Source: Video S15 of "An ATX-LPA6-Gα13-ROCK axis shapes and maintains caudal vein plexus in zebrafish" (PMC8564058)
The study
The authors use mutants, inhibitors and the stable LPA analogue OMPT, an LPA6 agonist, to test what LPA signalling does in tail vessels of living zebrafish embryos.

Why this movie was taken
It is the vehicle control for OMPT injection. A wild-type embryo was kept in the ATX inhibitor ONO-8430506 from 25 hpf; at 36 hpf it was injected near the heart with 1 nl of 0.1% BSA/PBS containing 0.2% Evans blue, without OMPT. Single panel, confocal, tail vessels. Grey/white is most likely fli1:EGFP (endothelial cells); red is most likely Evans blue fluorescence, showing where the injected solution goes. The paper's diagram gives, from dorsal to ventral, intersegmental vessels, caudal aorta, caudal vein plexus. Stated timing: every 20 s for 5 min; the file has more distinct frames than this implies. No clock or scale bar in the frames.

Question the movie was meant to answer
What, if anything, happens to the shape and size of the tail vessels after injection of the vehicle and dye alone?

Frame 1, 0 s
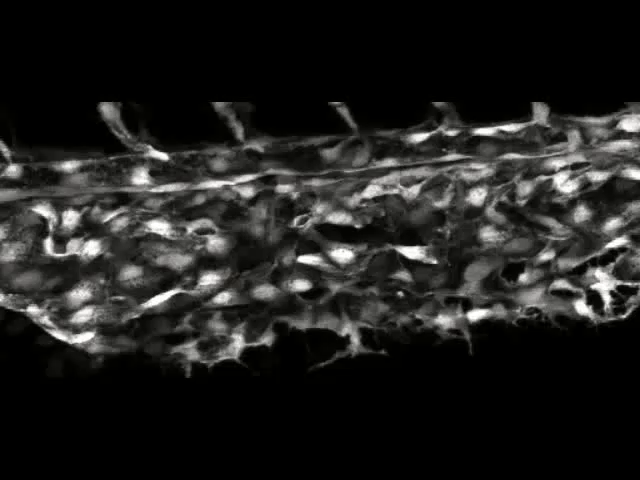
The caudal vascular bed carries blood out to the tail through the caudal artery and back toward the heart through the caudal vein plexus, with intersegmental vessels branching dorsally. In other zebrafish work, endothelial cells sprout ventrally from the caudal vein from about 25 hpf, then join into a honeycomb of channels around avascular gaps. ATX makes extracellular LPA, and LPA6 acting through Gα13 and ROCK would be expected to raise actomyosin tension in endothelial cells. Here ATX has been inhibited throughout this period, so LPA signalling is probably low, and the injection adds no agonist. The movie therefore tests whether added fluid, dye and handling alone change vessel shape.

In this frame, what is most likely fli1:EGFP outlines a narrow artery above a broad, nearly continuous endothelial plexus, with bright ovals where cell bodies and nuclei are thickest. Only a few small dark gaps divide the plexus, which would fit wide, poorly partitioned channels under ATX inhibition, although one frame without an untreated embryo cannot show that. Ventral-edge cells extend branched, filopodia-like processes, so the margin still looks angiogenic. No Evans blue signal is visible, so this frame serves as the baseline before dye arrives.

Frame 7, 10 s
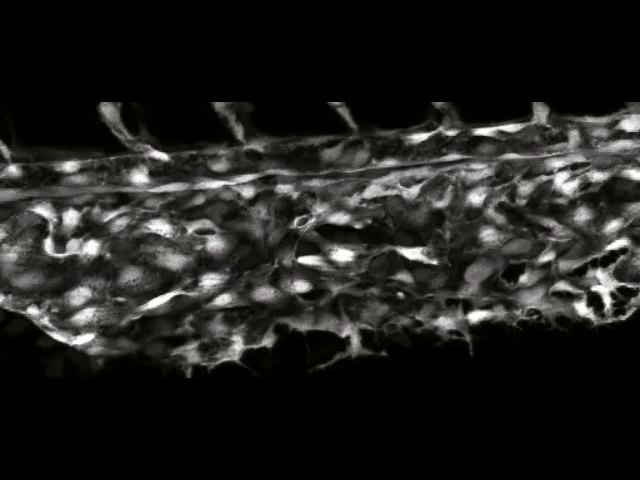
The plexus widens very slightly over this interval while the artery keeps its calibre. Ventral-edge cells move away from the artery along the whole visible tail, deepening the plexus by about 1%, and the broad channels and gaps keep their outlines otherwise. The same branched processes ride along with the margin, with no clear extension or retraction. The slightly sharper rims around some small ventral gaps and a thin strand beside the central gap are more safely read as a change in image clarity than as remodelling.

Evans blue has not convincingly reached these vessels, so dye exposure cannot explain the widening. Injected volume could raise venous pressure before dye reaches the tail, but flow recovering after handling or a small tilt of the embryo are alternatives, and a change this small needs the next images to confirm it. No contraction is seen. Actomyosin contraction can act within tens of seconds to minutes, so later frames are the real test.

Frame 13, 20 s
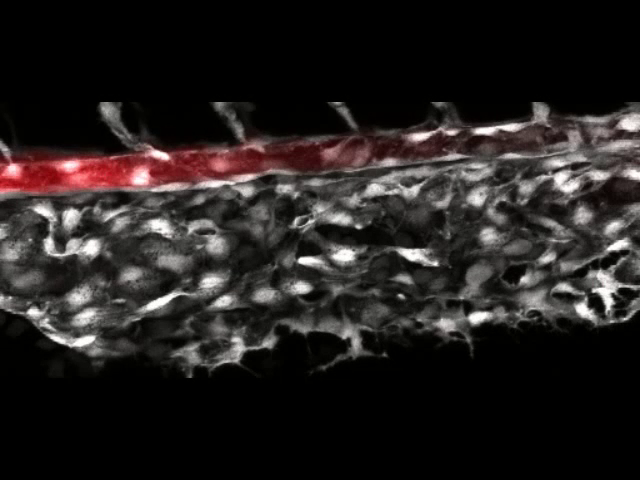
Blood flow has now carried the injected vehicle into the tail. Evans blue appears along the caudal artery between one frame and the next, brightest at what is presumably the heart-side end and fading toward the tail tip, as expected for a bolus arriving with arterial plasma. Evans blue binds albumin, here supplied in the vehicle, which should help keep it in the lumen. The weak haze just above the artery could be out-of-focus light, so it does not establish leakage.

Most of the plexus remains unstained, but a faint patch develops in the channels at the tailward end, probably the first dye turning from artery into venous return. The dye pattern then barely changes to 20 s because the same image is repeated, not because flow has stalled.

The plexus keeps widening, now about 2% deeper than at the start, as its ventral edge moves outward with its processes intact. The artery shows no clear change in calibre. The widening precedes dye in most venous channels, so added volume or pressure is a likelier cause than any effect of the solution on endothelium. There is no contraction.

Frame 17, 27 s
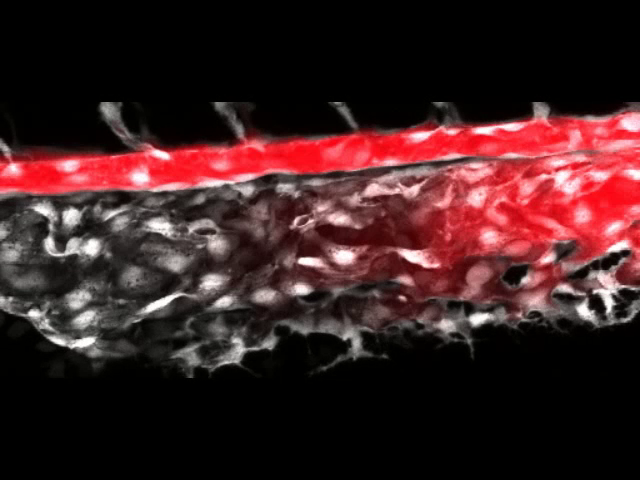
Blood flow is now carrying the vehicle through the turn at the tail and back toward the heart. Evans blue fills the whole artery and floods the tailward plexus, then fades headward, leaving the heartward channels unstained. This gradient fits venous return, with dye diluting as it spreads through the broad channels. The advance occurs in one step and the pattern then holds, because frames repeat.

The dye also distinguishes lumen from tissue. Small ventral gaps exclude it, as expected for avascular spaces, and so does the long slit just below the artery, which probably separates artery from vein. The large central "gap" takes on a weak tint, so my earlier reading needs correcting: it is probably at least partly lumen, although out-of-focus dye could contribute. Intersegmental vessels and ventral processes show no clear filling, so they are probably poorly perfused or not yet open.

The plexus has continued to widen, to about 3% beyond its starting depth, without losing its gaps, while the artery keeps its calibre. Heartward channels that dye has not reached widen at least as much as tailward ones, which points to pressure or volume rather than to exposure of the endothelium. No contraction is seen.

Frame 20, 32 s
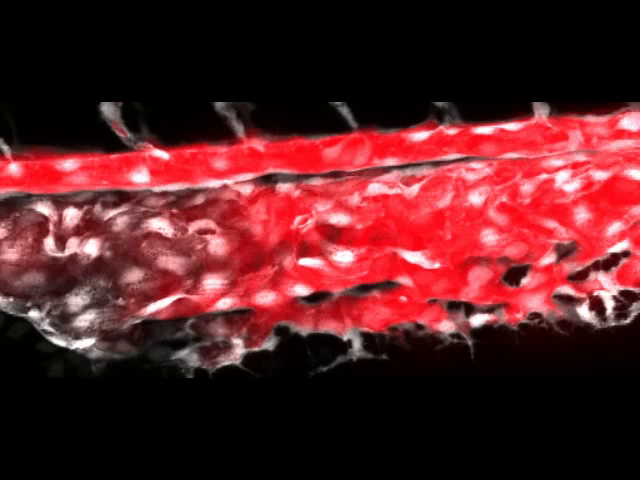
Venous return has now carried Evans blue through the middle of the plexus, with only a diluted front reaching the heartward channels. The advance again comes in one step, so its true speed cannot be read. Dye spreads across nearly the full plexus depth, as expected if these broad channels interconnect freely.

The large central "gap" fills strongly apart from small, darker pockets, supporting my revised reading that it is mostly lumen. Narrow ventral slits still exclude most dye, while the channel beneath them fills, so the slits are probably avascular tissue between two perfused paths. The long slit below the artery also stays mostly dark. One intersegmental vessel gains weak dye near its base, suggesting limited entry, whereas ventral processes remain unfilled.

The plexus is now about 4% deeper than at the start, and its ventral cells have moved outward together while the artery keeps its calibre. Most of the endothelium is exposed to vehicle without contraction. The gentle widening fits venous channels being stretched by added fluid, though pressure is not measured and slower responses remain possible.

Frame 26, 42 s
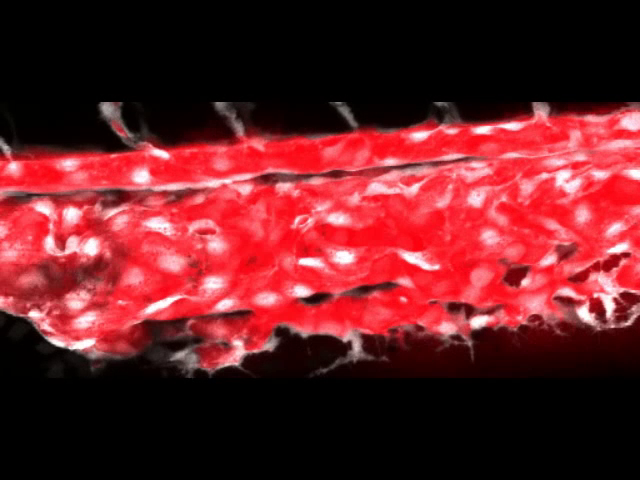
Venous return has now carried Evans blue through the heartward channels, so nearly the whole plexus endothelium is exposed to vehicle. The filling again appears in a single step after a held pattern. A dim pocket persists beneath the U-shaped endothelial strand, probably slow mixing in a poorly flushed recess or unlabelled cells displacing plasma, such as blood cells.

A bulge on the heartward ventral margin also fills, so this part of the angiogenic edge already has a lumen connected to the circulation, while the thinnest processes remain unfilled. The mid-plexus slits stay dark, supporting their reading as avascular tissue. The tailward ventral gaps, however, now take on a weak tint, and the haze beyond the ventral margin strengthens slightly. This could be modest leakage or out-of-focus dye, so my claim that those gaps exclude dye now holds less firmly.

The plexus has widened further, to about 5-6% beyond its starting depth and about 7% at its heartward end, while arterial calibre, the endothelial strand and the slits hold. The thin-walled venous bed therefore stretches where the artery does not, as expected if extra volume collects on the compliant venous side. No contraction is visible, although the heartward endothelium has only just been strongly exposed.

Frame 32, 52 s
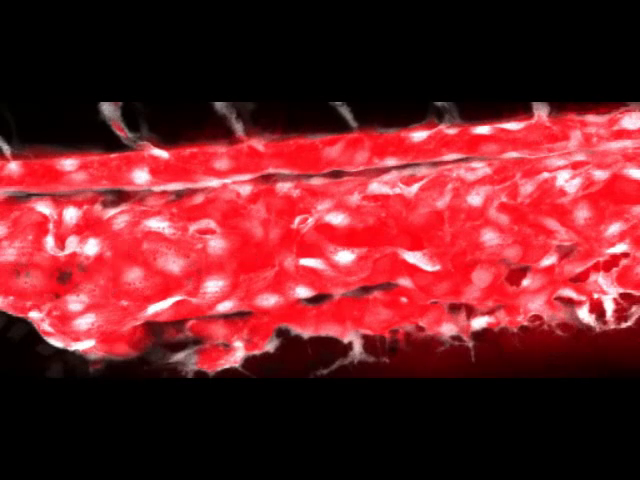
Recirculating blood has now mixed Evans blue into most of the last poorly flushed recess, so the plexus is close to uniformly filled. The dim pocket beneath the U-shaped endothelial strand shrinks to a few dark spots in one step, favouring slow mixing over a packed mass of blood cells. The spots that remain could be single unlabelled cells or tissue pillars. The heartward ventral bulge also brightens, confirming its connection to flow.

Tint deepens again in the tailward ventral gaps and in the tissue beyond that margin, while the mid-plexus slits stay mostly dark. This local rise makes leakage more plausible, though out-of-focus dye could still contribute. I earlier leaned on albumin to retain the dye, but the injectate carries over 100 Evans blue molecules per BSA, so much of it could be free and able to escape.

The plexus is now about 6% deeper than at the start, nearly 8% at its heartward end, with its ventral margin and processes displaced outward together. Arterial calibre and the strand hold. Endothelium exposed throughout shows mild stretching, probably from fluid load, and no contraction.

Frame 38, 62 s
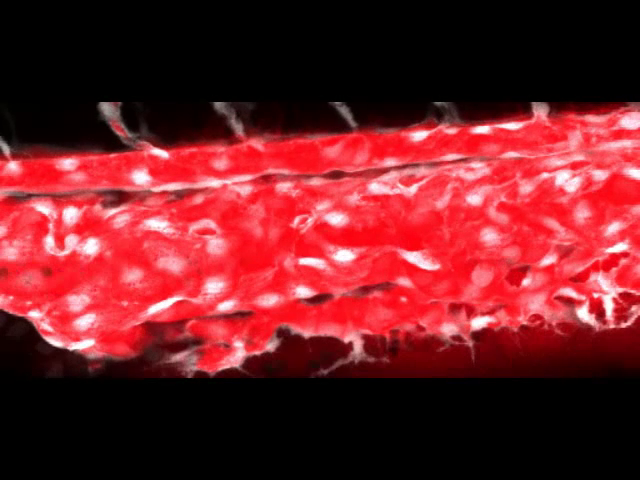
Venous flow is now moving the last unlabelled objects out of the heartward recess, while the endothelium around them stays put. Two dark spots beneath and headward of the U-shaped strand give way to two fainter ones with almost the same spacing, both shifted toward the heart by the same short distance. They are most simply the same objects carried with venous return, so my suggestion of tissue pillars is unlikely for them: a pillar would stay anchored to its neighbours. Blood cells or clumps excluding Evans blue, drifting slowly in a sheltered part of the stream, fit better, though one step cannot prove identity.

Tint deepens again in the tailward ventral gaps and nearby tissue, and in the mid-plexus slits. This gradual rise with luminal dye already high fits slow escape of small, unbound dye, although out-of-focus signal remains possible.

The plexus has stopped widening and remains about 6% deeper than at the start, while arterial calibre and ventral processes hold. Further vehicle exposure thus adds no more stretch and brings no contraction.

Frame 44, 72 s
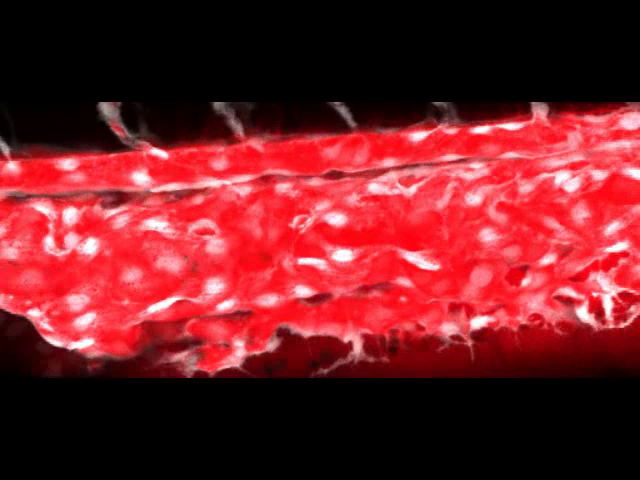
Venous flow clears the two drifting dark spots from the heartward end, while the plexus walls stay almost still. Small faint spots now stand out farther upstream. One cluster lies where dark spots were already visible at 42 s, so it is not simply a new arrival: it could be blood cells held at one site, cells repeatedly passing a slow region, or a small fixed structure. The spot nearer mid-plexus is more likely a passing blood cell, but one step cannot track it.

The mid-plexus slits lose more contrast, and the tissue beyond the ventral margin deepens, now also beneath the heartward bulge. With luminal dye already high, this continuing rise outside the vessels fits slow escape of unbound Evans blue, with out-of-focus light a possible contributor.

The plexus remains about 5% deeper than at the start, slightly less than at its widest, while arterial calibre, the U-shaped strand and ventral processes hold. The mild stretch may be starting to ease; there is no active-looking contraction.

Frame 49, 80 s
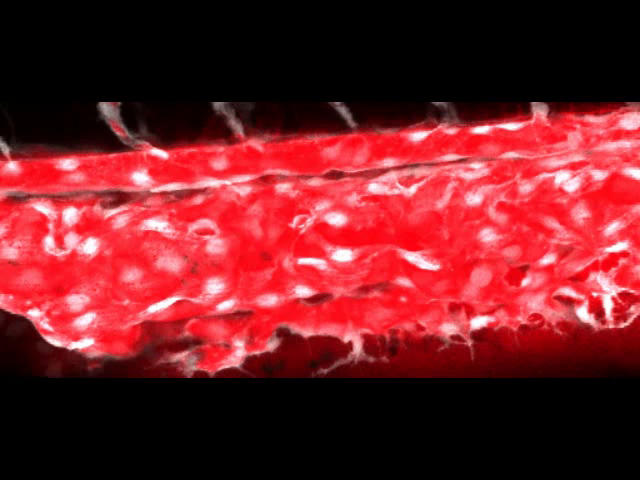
The plexus endothelium and the circulating Evans blue show no new change here, because the image from 72 s is repeated through this interval. The artery, the U-shaped strand, the slits and the branched ventral processes are necessarily the same.

For the same reason, the faint dark spots staying in place says nothing about whether they are lodged cells or anchored tissue, and steady dye in the lumen, the intersegmental vessels and the tissue beyond the ventral margin is no evidence of a plateau. The plexus is still about 5% deeper than at the start. With ATX inhibited and no agonist added, the control finding so far is mild widening without contraction, with neither tension nor pressure measured.

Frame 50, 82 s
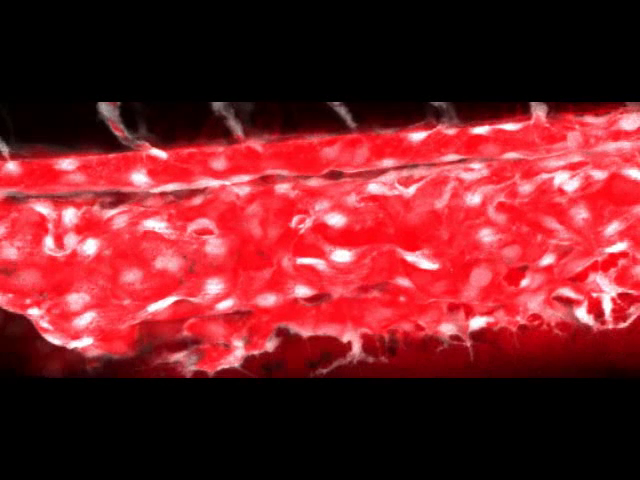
Venous flow is again carrying unlabelled objects, most likely blood cells, through the heartward channels, while the endothelium around them stays still. Two small dark patches now exclude Evans blue there, one by the heartward limit of the view and one just inside the ventral wall, where dye was nearly continuous before. The upstream cluster keeps its place, as does a smaller spot nearer mid-plexus that shrinks without vanishing. The new patches therefore need not have come from those spots, and a cell held in slow flow or a small fixed structure remains possible for the cluster. Slow or lodged cells near the wall would be the easiest to catch, since fast ones should blur out.

The mid-plexus slits and the tissue beneath the heartward bulge take on clearly more Evans blue while the lumen changes little. That favours slow escape into tissue, although a saturated lumen could hide a rise in out-of-focus light.

The plexus remains about 5% deeper than at the start. Arterial calibre, the U-shaped strand and ventral processes hold, with no contraction.

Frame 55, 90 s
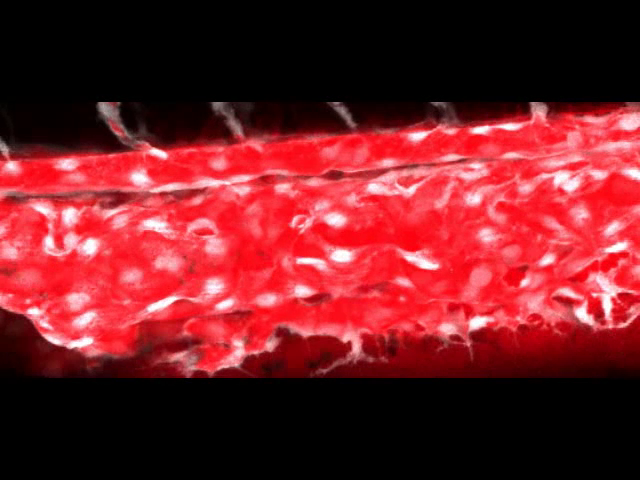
The plexus endothelium shows no visible response over this interval: arterial calibre, the U-shaped strand, mid-plexus slits and branched ventral processes all keep their outlines. Evans blue is also unchanged in the lumen, in the tailward ventral gaps and in the tissue beyond the margin, so nothing here argues further for or against leakage.

The two dark patches in the heartward channels, probably blood cells, stay exactly where they were. In flowing blood this would suggest lodged cells, but the whole image is repeated, so their stillness says little about flow or adhesion, and the interval adds no real observation to the control. The conclusion still rests on the earlier steps, in which the plexus widened by about 6% and then eased slightly as dye spread, without contraction, while ATX was inhibited and no LPA6 agonist was added.

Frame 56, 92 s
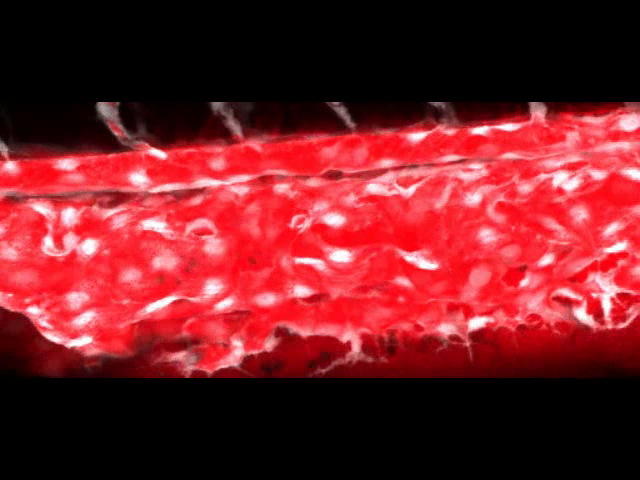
Venous flow has now cleared the two dark patches from the heartward channels, so the unlabelled objects there, probably blood cells, were not firmly lodged. Evans blue fills both places in one step, while a new dark spot appears a little farther upstream, probably a different cell arriving on the venous path. The cluster beside it stays at its earlier place, as does the spot nearer mid-plexus, so these are held in slow flow or fixed rather than freely carried.

Evans blue deepens again in the mid-plexus slits and in the tissue beneath the heartward bulge. Dark spots also stand out more clearly in the tissue beyond the ventral margin. They could be non-endothelial cells outlined by dye in the surrounding interstitium, which modestly favours slow leakage over out-of-focus light, though does not prove it.

The plexus is still about 5% deeper than at the start, while arterial calibre, the U-shaped strand and ventral processes hold. Mild widening is the only visible vessel response; there is no contraction.

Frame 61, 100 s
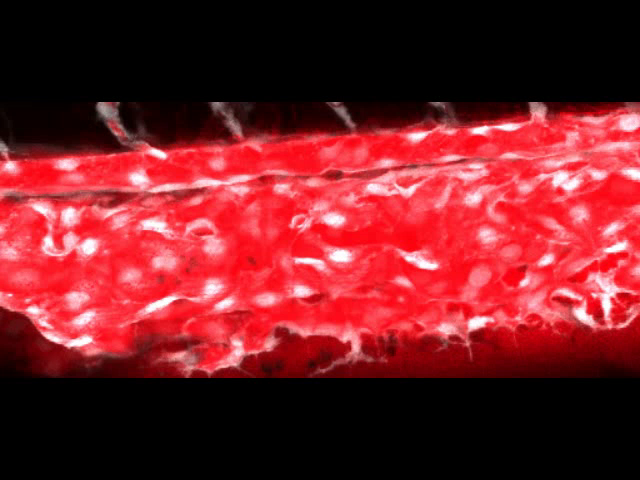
The plexus endothelium shows no visible response over this interval. The artery keeps its calibre, and the U-shaped strand, mid-plexus slits and branched ventral processes all hold their outlines. Evans blue also stays level in the lumen, the slits and the tissue beyond the ventral margin, so the case for slow leakage neither gains nor loses support.

The small dark spots in the plexus, probably blood cells, stay in place along with everything else. Because the whole image is repeated, their stillness is not evidence that they have lodged, and this interval adds no new observation time. The control result is unchanged: with ATX inhibited and no LPA6 agonist added, the plexus is still a few percent wider than before the dye arrived and has not contracted, as would be expected if fluid and handling load the veins but do not trigger endothelial actomyosin contraction.

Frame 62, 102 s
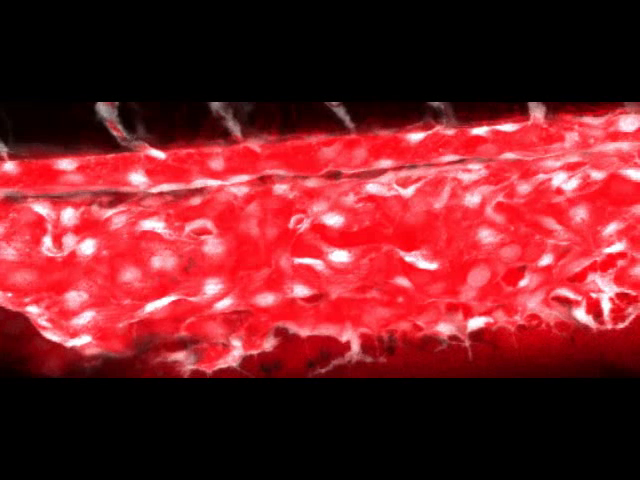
Venous flow has probably carried off or rearranged more of the unlabelled objects, most likely blood cells, while the plexus endothelium stays still. Of the small dark spots in the heartward half of the plexus, the one nearest mid-plexus fills with Evans blue in one step and the one closest to the bulge clears or moves. The faint cluster between them remains where it has been, on and off, since 42 s, perhaps cells held in slow flow near the wall or a small fixed structure.

The dark spots beyond the ventral margin also keep their places, which fits resident non-endothelial cells outlined by dye outside the flow. Tissue beneath the heartward bulge gains more tint, and the mid-plexus slits are now almost as stained as the lumen. Their slow filling, long after the channels around them, fits dye seeping into tissue better than flow through an open channel, though out-of-focus light may add to it.

The plexus remains nearly 5% deeper than at the start and is easing slowly, most at its heartward end. Arterial calibre, the U-shaped strand and ventral processes hold, with no contraction.

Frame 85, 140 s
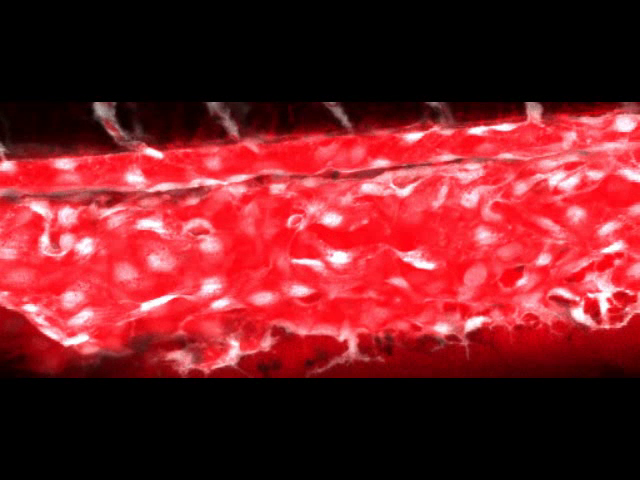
Venous flow continues to clear unlabelled objects while the plexus endothelium stays at rest. The faint dark cluster in the heartward half fades within about 10 s and does not return, so the small fixed structure I allowed at 102 s now looks unlikely; blood cells held for about a minute in slow flow fit better. The pocket cradled by the U-shaped strand turns slightly duller as its rim stays in place, perhaps because blood cells or slow plasma have collected there again, though tissue drift or a small focus change could do the same.

Evans blue strengthens between the intersegmental vessels, above the artery, and in the tissue beneath the heartward bulge. The mid-plexus slits have lost their dark contrast altogether. Slow escape into tissue fits these gradual gains, with out-of-focus dye a possible contributor. The intersegmental vessels show no clear filling beyond weak dye near one base.

Arterial calibre and the ventral processes hold, apart from a slight headward drift of the whole tissue. The plexus is still 4-5% deeper than at the start, so the early widening is easing only slowly, and there is no contraction.

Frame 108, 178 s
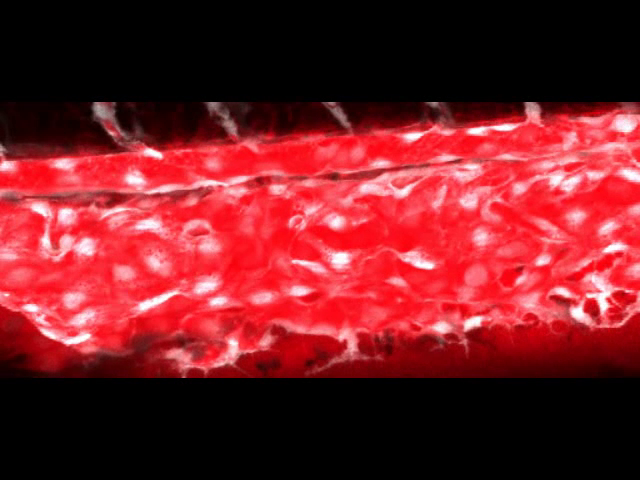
The plexus is slowly returning toward its starting depth nearly three minutes into the movie. It is now under 4% wider than at the start, with its heartward end recovering fastest, while arterial calibre and the branched ventral processes hold. Such a slow, smooth return fits venous pressure easing or fluid leaving the vessels better than an active contraction, though the movie reports neither. Small shape changes at the base of the U-shaped strand are not matched by its neighbours, and a focus shift could produce them. The pocket it cradles stays dull rather than refilling with Evans blue, which fits slow exchange or retained blood cells in a sheltered recess.

At about 162 s a compact bright object appears in the heartward plexus near the ventral wall, in a single image that is held to 170 s, and is gone in the next. It is too brief for a resident endothelial cell, and may be a circulating cell carried through; fli1:EGFP also labels some blood-lineage cells in zebrafish, but one sighting cannot identify it.

The most heartward large intersegmental vessel shows slightly more dye along its proximal part, so it may be exchanging slowly with arterial plasma.

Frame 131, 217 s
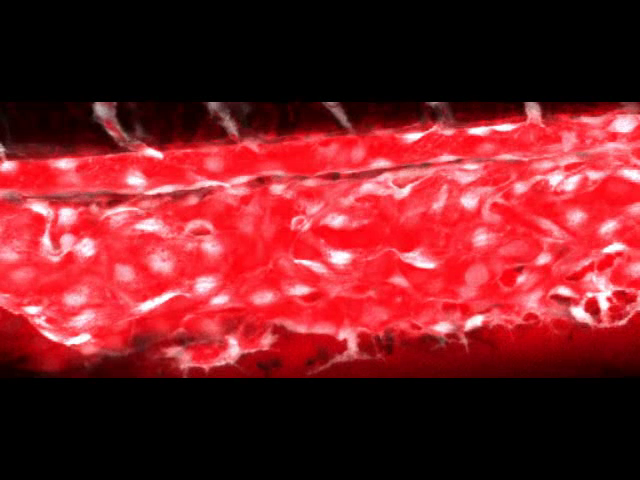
The plexus endothelium stays uncontracted more than three and a half minutes into the movie, and the bed is now about 3% deeper than at the start. The artery keeps its calibre, nuclei keep their neighbours, and the artery-vein slit and branched ventral processes hold, apart from small shifts shared between structures. With ATX inhibited and no LPA6 agonist added, the remaining widening eases only slightly over this interval, and no contraction appears even at a time when a slower actomyosin response could have developed.

Evans blue strengthens slightly within the pocket enclosed by the large heartward group of ventral-edge cells. Dye may be entering a nascent lumen or collecting in interstitium between processes. The most heartward large intersegmental vessel also keeps dye along its proximal part, consistent with slow exchange with arterial plasma.

Fine dark dots cluster around several endothelial nuclei and persist throughout. They are far smaller than the nuclei and stay beside them, so they are probably vesicles excluding GFP rather than passing blood cells, although their identity is unmarked.

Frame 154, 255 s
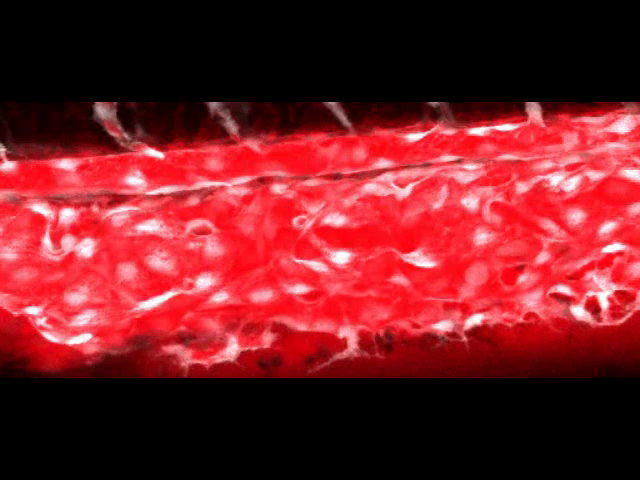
The plexus endothelium stays uncontracted more than four minutes in, late enough for a sustained actomyosin contraction to have begun to show. The bed is now under 3% deeper than at the start, its early widening still easing evenly along the tail. The artery keeps its calibre, nuclei keep their neighbours, and the branched ventral processes hold.

Small local changes build up gradually rather than in one step. The endothelial arch in the heartward half looks more like a closed ring around a dye-filled space, a small rounded outline becomes clearer at the tip of a nearby elongated cell, and the base of the U-shaped strand broadens. As the ventral plexus settles back, these structures may be shifting relative to the imaged depth, so a slow change of focus is as likely as remodelling.

The pocket among the large heartward group of ventral-edge cells looks less strongly stained mainly because endothelial signal has strengthened over it, while Evans blue itself stays high. The gain I reported at 217 s is therefore not good evidence of filling. The artery-vein slit shows no clear change in tint.

